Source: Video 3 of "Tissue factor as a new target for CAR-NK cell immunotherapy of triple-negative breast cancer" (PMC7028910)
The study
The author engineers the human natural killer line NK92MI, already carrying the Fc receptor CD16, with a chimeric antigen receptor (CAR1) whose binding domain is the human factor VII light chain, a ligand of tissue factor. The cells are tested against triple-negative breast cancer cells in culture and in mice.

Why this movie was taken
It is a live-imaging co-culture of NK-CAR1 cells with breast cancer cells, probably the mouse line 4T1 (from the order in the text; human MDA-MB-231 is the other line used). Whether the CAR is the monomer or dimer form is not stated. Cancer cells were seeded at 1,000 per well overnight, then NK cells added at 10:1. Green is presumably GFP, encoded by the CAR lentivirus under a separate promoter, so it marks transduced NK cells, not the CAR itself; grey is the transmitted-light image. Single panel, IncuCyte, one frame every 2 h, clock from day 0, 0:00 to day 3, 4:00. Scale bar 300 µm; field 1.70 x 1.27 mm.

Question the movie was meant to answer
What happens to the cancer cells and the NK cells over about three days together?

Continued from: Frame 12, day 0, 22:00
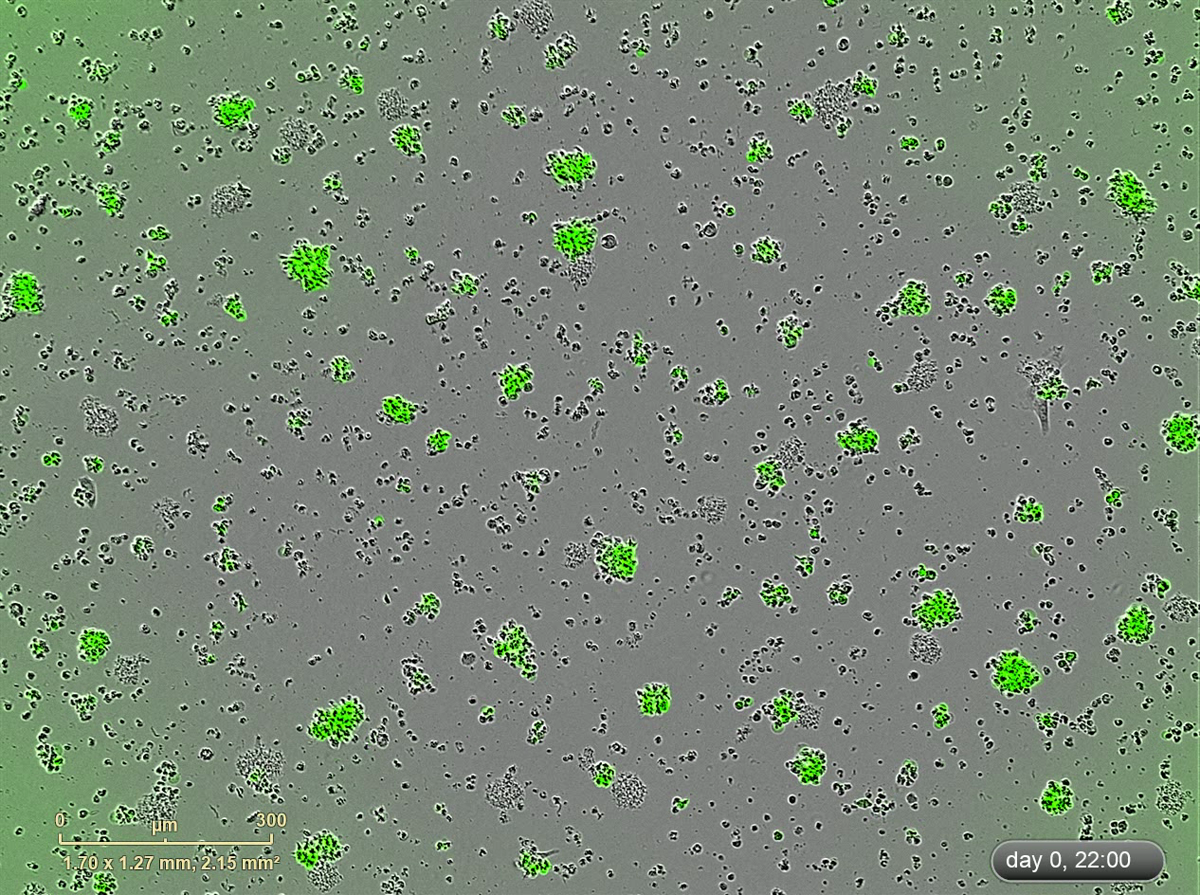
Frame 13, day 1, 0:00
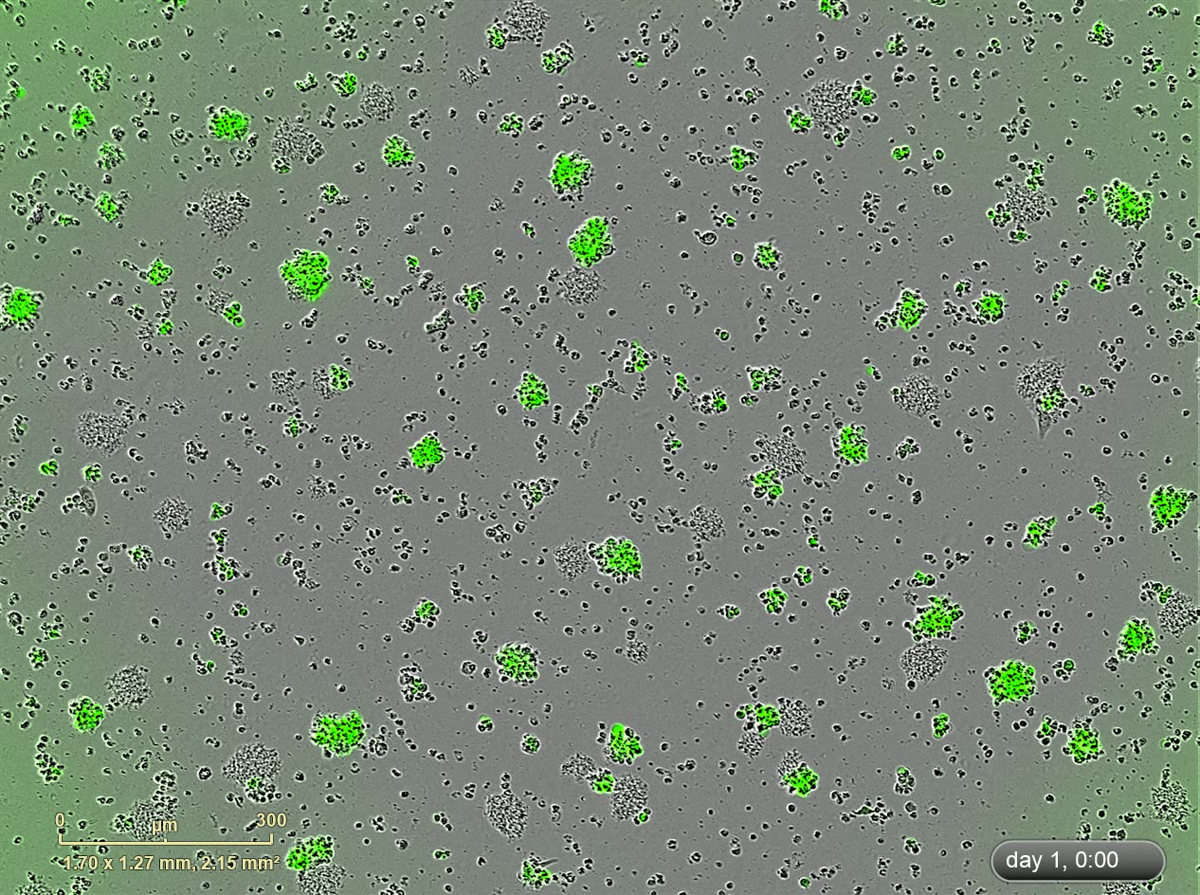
The granular bodies are now the fastest-changing part of the culture, and they look increasingly like growth. Most stay in place and spread outward without thinning: one at the left reaches about 75 µm, and the one beneath a large NK cluster in the upper middle becomes a full disc. New small patches appear, including a pair beside a small GFP-positive cluster. Several bodies gain roughly half or more in area in two hours, too fast for tumour or NK division but plausible for colonies of a yeast-like contaminant. Debris spreading from broken clumps is still possible, but it should thin out as it widens.

The NK clusters beside them keep strong GFP, and two neighbours left of centre have apparently fused into one compact body.

The tapered target keeps a shorter lower process, while the mass over its upper end enlarges, so overgrowth could be hiding or mimicking injury there. The left-hand target, clear of any granular body, is still attached with a small NK group at its side.

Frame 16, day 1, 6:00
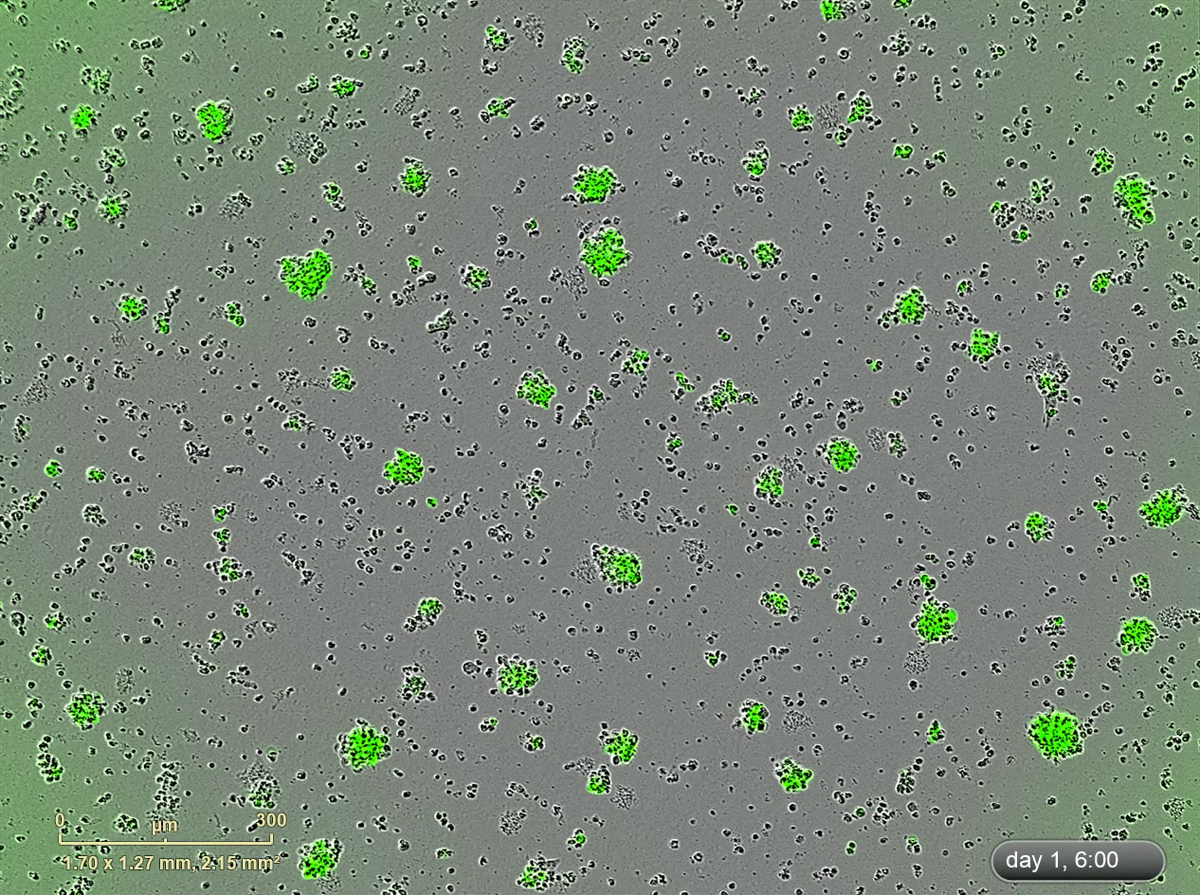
The first clear loss of an attached target comes now. The flat cell near the left side, gripped by NK cells since the start, still shows its outline at 0:00; by 2:00 it is gone, and a compact knot of small, GFP-poor round cells sits in its place through 6:00. Collapse after about 26 hours of contact fits killing by perforin and granzymes, and no granular body overlay this cell, though detachment for another reason is not excluded. The tapered target, by contrast, was only masked: its lower process reappears sharply at 4:00 as the granular mass recedes, and is thinner at 6:00.

The granular bodies peak by about 2:00 and then shrink together. Two that had joined beside a small GFP-positive cluster are a sparse streak by 4:00, and by 6:00 mostly small or faint patches remain. Fine specks appear between the cells as this happens, so the bodies probably shed their particles; NK cells are not known for engulfing debris. Microbial colonies breaking up or loose cell debris dispersing would both fit. In another recording from this study similar bodies peak and shrink at the same hours, while one with similar NK clusters lacks them, so NK activity alone does not make them.

The NK clusters outlast this phase, and in the lower right two that touch at 4:00 form one rounded body by 6:00.

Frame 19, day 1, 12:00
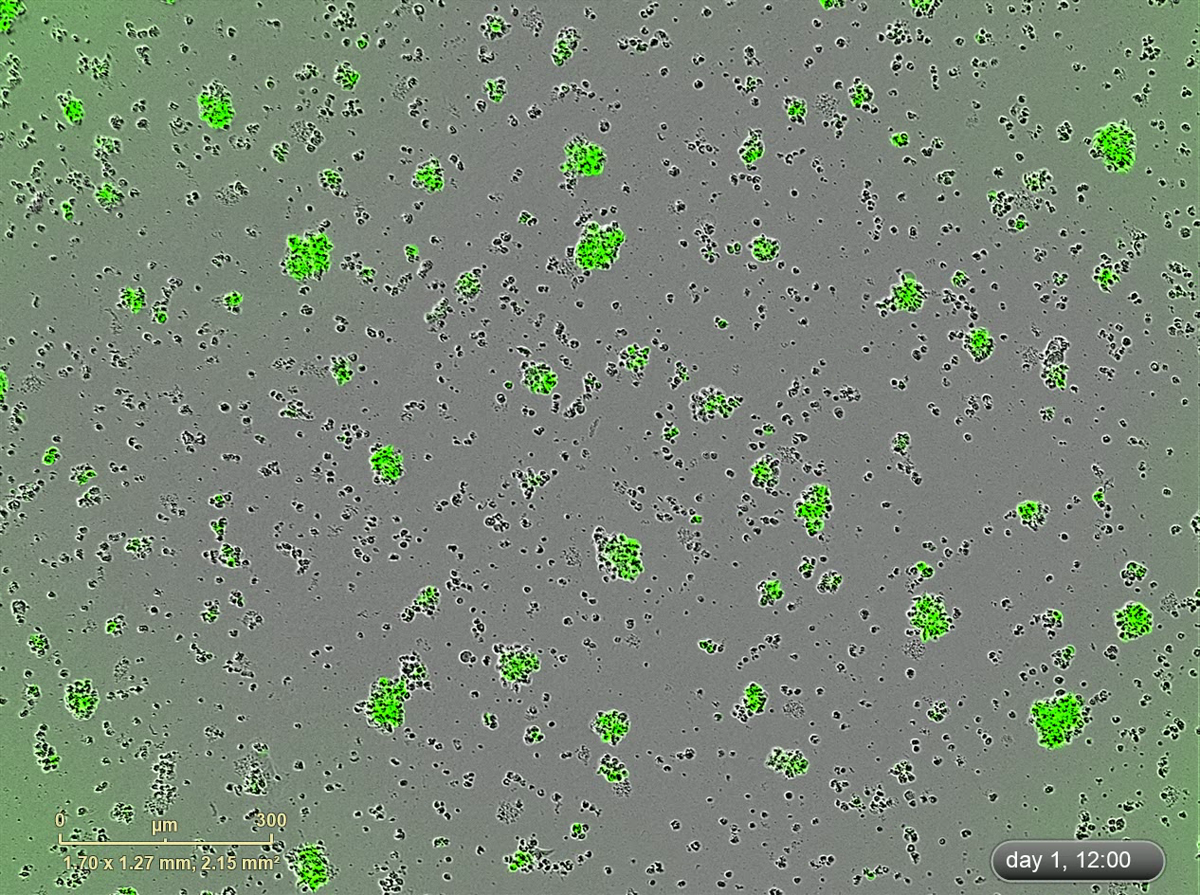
The tapered target now gives way. Its lower process, thin but still extended at 8:00, is gone by 10:00, and the cell body has drawn up into a compact, rough-edged lump against its NK cells by 12:00, with granular material beside it. After more than thirty hours of contact, it is the second attached cell to collapse under NK cells here: perforin and granzymes can dismantle a target's cytoskeleton and adhesions. The slow onset would suit repeated sublethal hits that add up, as shown for cytotoxic T cells on solid-tumour targets [PMC8410835], but detachment from stress or mitotic rounding is not excluded, and CAR dependence cannot be judged. The lower-edge target still extends a process, so the attached cells do not fail together.

NK clusters remain mobile and adhesive. Right of centre, a large cluster shifts roughly 100 µm between 10:00 and 12:00 and appears to take in a small GFP-positive neighbour, becoming elongated; in the lower left, another joins a GFP-poor clump. One lower cluster instead flattens and loses much of its GFP by 12:00, so its cells may be dispersing or dying. The remaining granular patches mostly persist or fade, with no renewed expansion.

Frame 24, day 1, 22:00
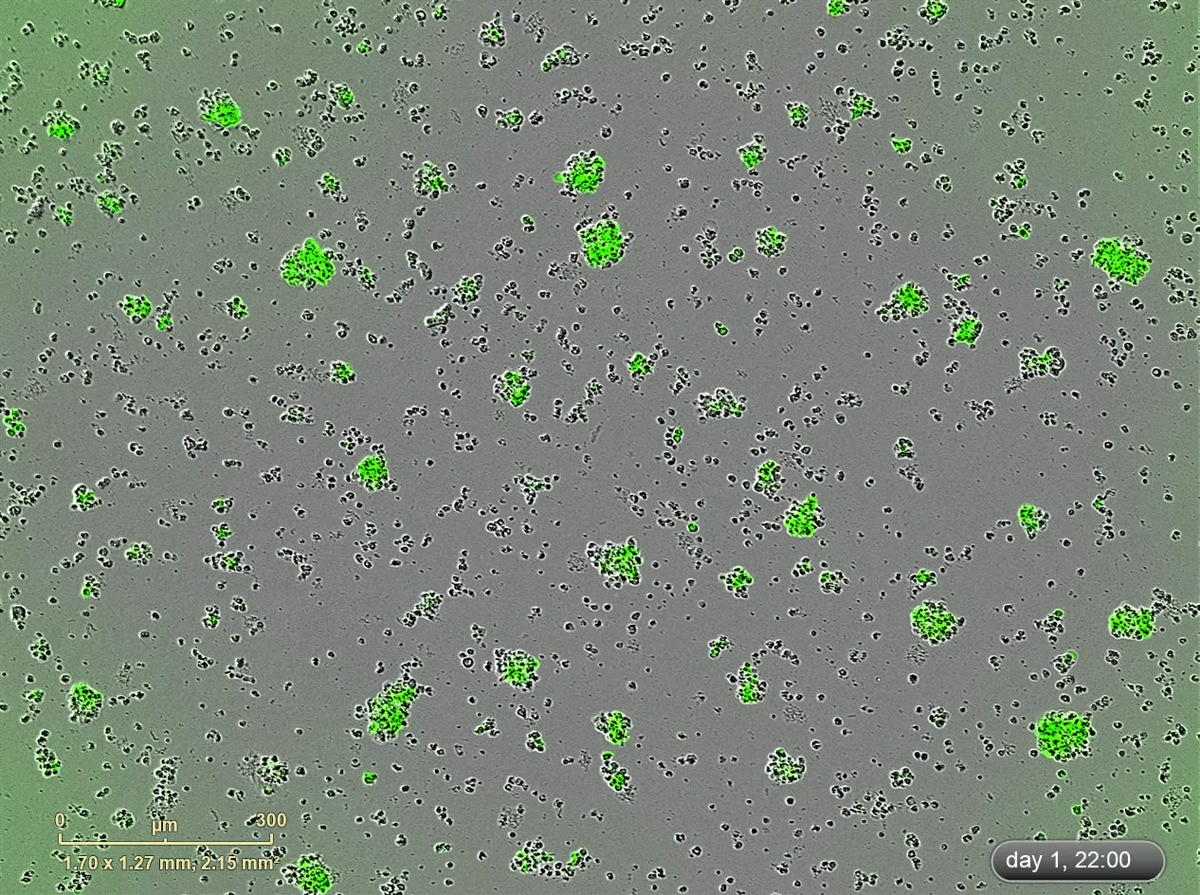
The NK population is now remodelling its clusters more than gaining or losing cells. In the lower left, the large cluster and its GFP-poor partner consolidate into one elongated body, with GFP-positive cells extending into the join, so fusion mixes bright and dim cells. An elongated cluster toward the right edge changes shape repeatedly but keeps its GFP, while a smaller one in the upper left fades by more than half, as would happen if GFP-positive cells died or left. A smooth, thin-walled balloon sits on one cluster right of centre from 14:00 to 18:00 but is gone by 22:00, consistent with another swollen cell rupturing.

The largest upper-right cluster travels about 150 µm, mostly between 14:00 and 18:00, then nearly stops; that burst suggests drift or a released tether more than steady crawling. The collapsed tapered target stays lodged in its NK group, and the whole group turns and shifts by 18:00, so the target has lost its own anchorage.

No expanding patch of cancer cells appears after 46 hours, although the lower-edge target keeps a thin process. In two other recordings of this study, whose conditions are not stated to me, spread cells form sheets by this time, so the sparse cells here fit tumour control. Without a matched target-only well, that cannot prove killing or CAR dependence.

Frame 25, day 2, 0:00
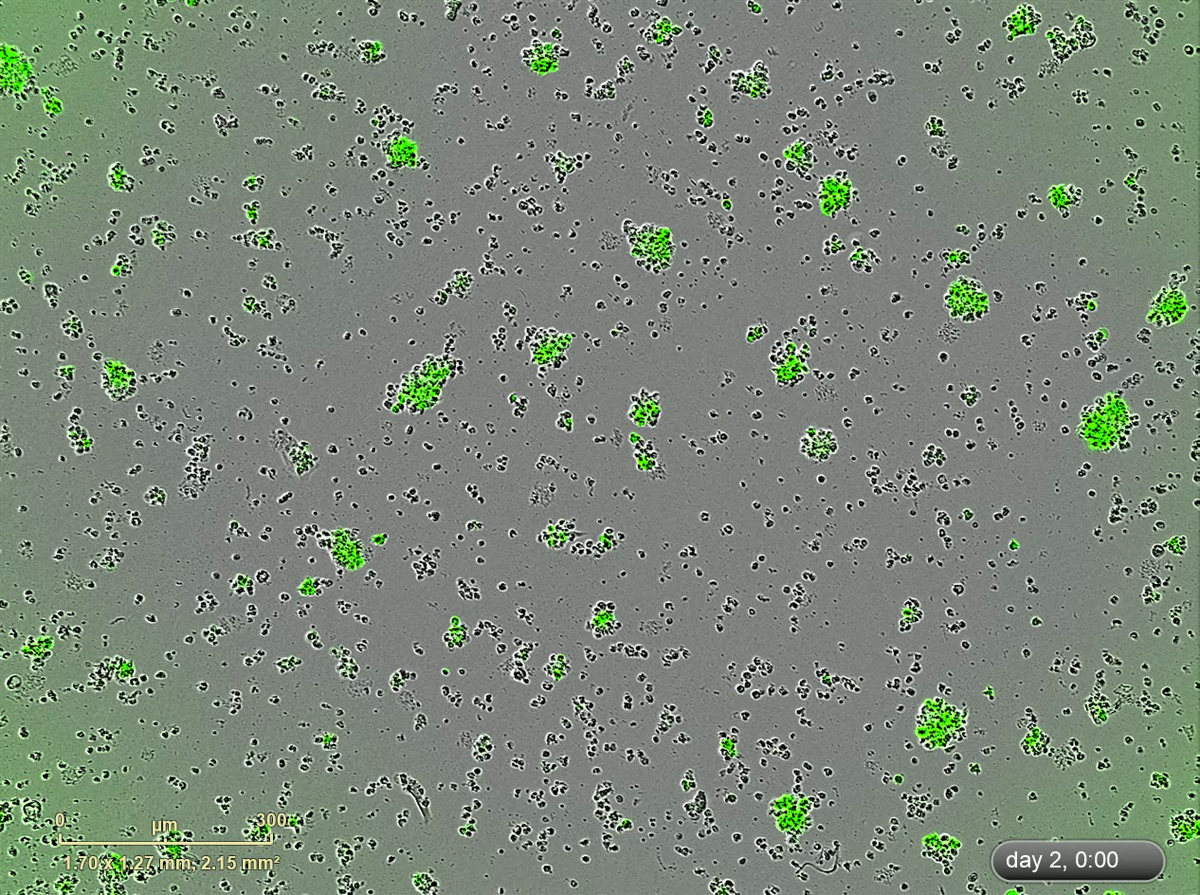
The NK population changes little over these two hours. The imaging position jumps by about 0.46 mm, so the shared displacement of nearly every cluster is not migration. With that removed, the large GFP-positive clusters keep nearly the same neighbours, spacing and brightness. The two neighbours near the centre are still unfused, and the elongated body formed by fusion has not rounded, so remodelling is slow and bright and dim cells stay held together by adhesion.

The newly exposed strip is more informative about the cancer cells. A long spindle-shaped cell lies there with several small round cells along its upper half, the shape of an attached, spread tumour cell already in contact with NK cells. A thin, curved strand of even width nearby looks more like a fibre than a cell. A faint tapered edge also shows beneath a mostly dim cluster with granular material beside it, possibly another target or its remnant. The lower-edge target still extends a short process from beneath its NK cluster. If these are living cancer cells, some have survived about 48 hours, so tumour control in this well is incomplete. The newcomers have no visible history, so whether they resisted NK attack or escaped contact until recently is unknown.

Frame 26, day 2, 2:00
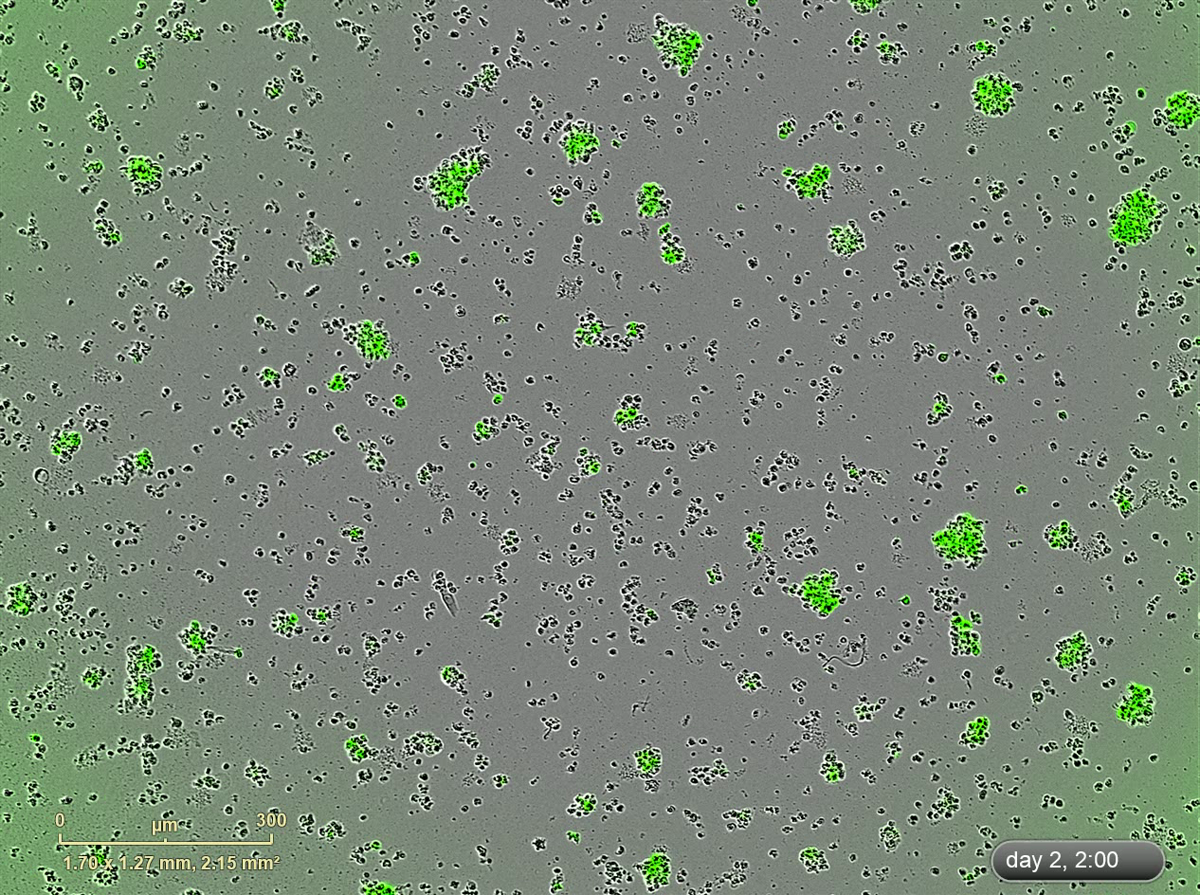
The NK clusters are still motile and held together by adhesion, but this interval brings slow rearrangement, not fusion. The imaging position jumps again, by roughly 0.29 mm, so I count only movement relative to neighbours. Two large GFP-positive clusters in the lower right close their gap from about 250 to 210 µm, and one becomes lobed. Another, right of centre, changes from a compact body to a broad, angular one beside a granular patch. Crawling cells could reshape a cluster this way, with drift adding to the travel. The neighbours near the centre remain unfused, and the large clusters keep strong GFP.

The spindle-shaped cell persists with small round cells gathered on its upper end and its lower body flat and sharply outlined, so this probable cancer cell is still attached under NK contact. The lower-edge target keeps its short process too. By contrast, the tapered edge beneath the mostly dim cluster is now hard to find. Retraction after NK attack is possible, but so is simple covering. The newly exposed strip contains NK cells and granular debris but no obvious spreading tumour colony.

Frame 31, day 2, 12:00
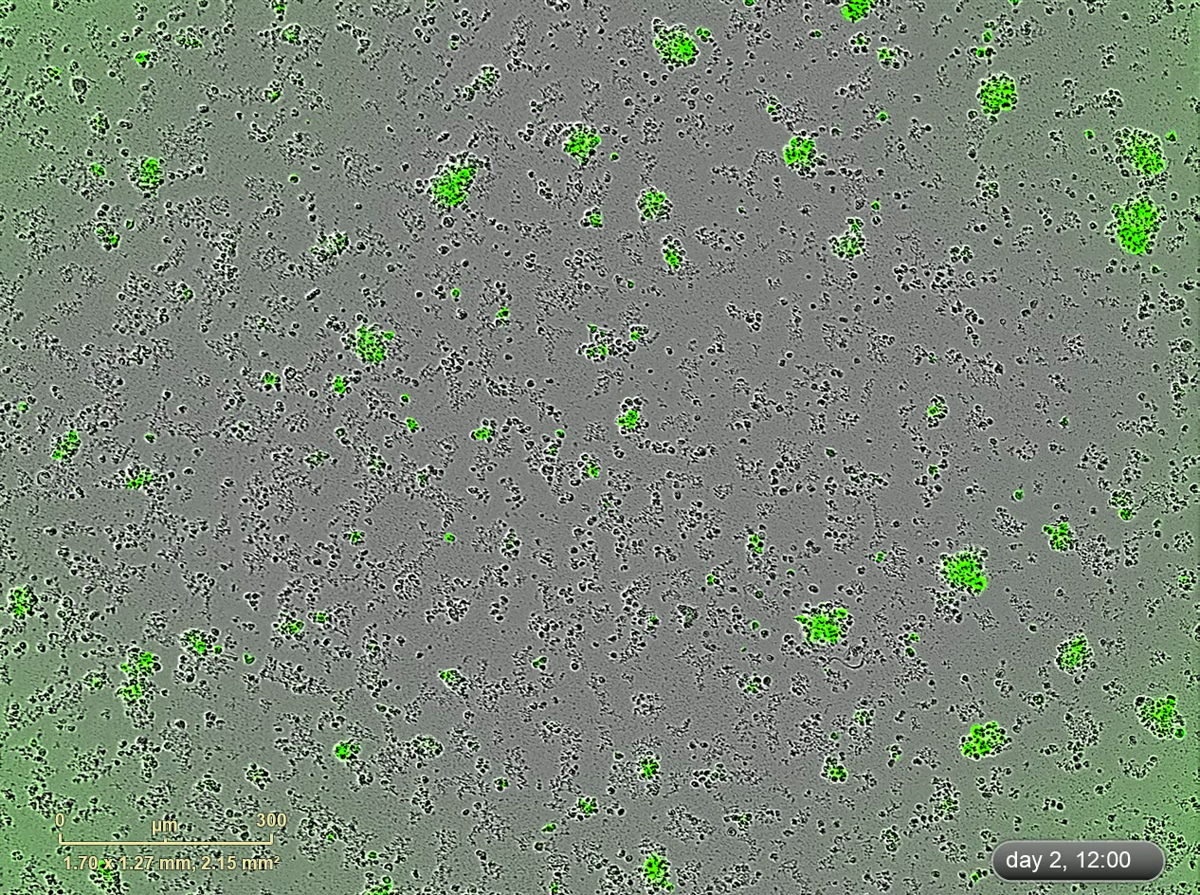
Another attached target gives way early in this interval. The spindle-shaped cell, spread with NK cells on it at 2:00, has rounded into a compact lump among those cells by 4:00 and does not spread again by 12:00. It collapses before granules reach it, so overgrowth did not hide it; rounding within two hours under NK contact fits killing, though mitotic rounding or stress detachment is not excluded. The lower-edge target holds its process until 6:00 and shows none at 8:00, after about fifty hours, but its NK cells may simply have covered it.

The culture is then filled by a second wave of fine granular material. Small particles thicken first on the left by about 6:00–8:00, then spread, and by 12:00 granular patches occupy most gaps between cells. Their amount rises far faster than NK or tumour cells could divide, so a multiplying microbe is likely; fragments from dying cells, or settled debris, remain possible.

NK adhesion still works: in the lower right, an elongated cluster leaves its GFP-poor neighbour and joins a smaller GFP-positive one by 4:00. Near the right edge, two large clusters abut by 4:00 but have not rounded into one by 12:00. An elongated lower-left body loosens at times without lasting loss of GFP.

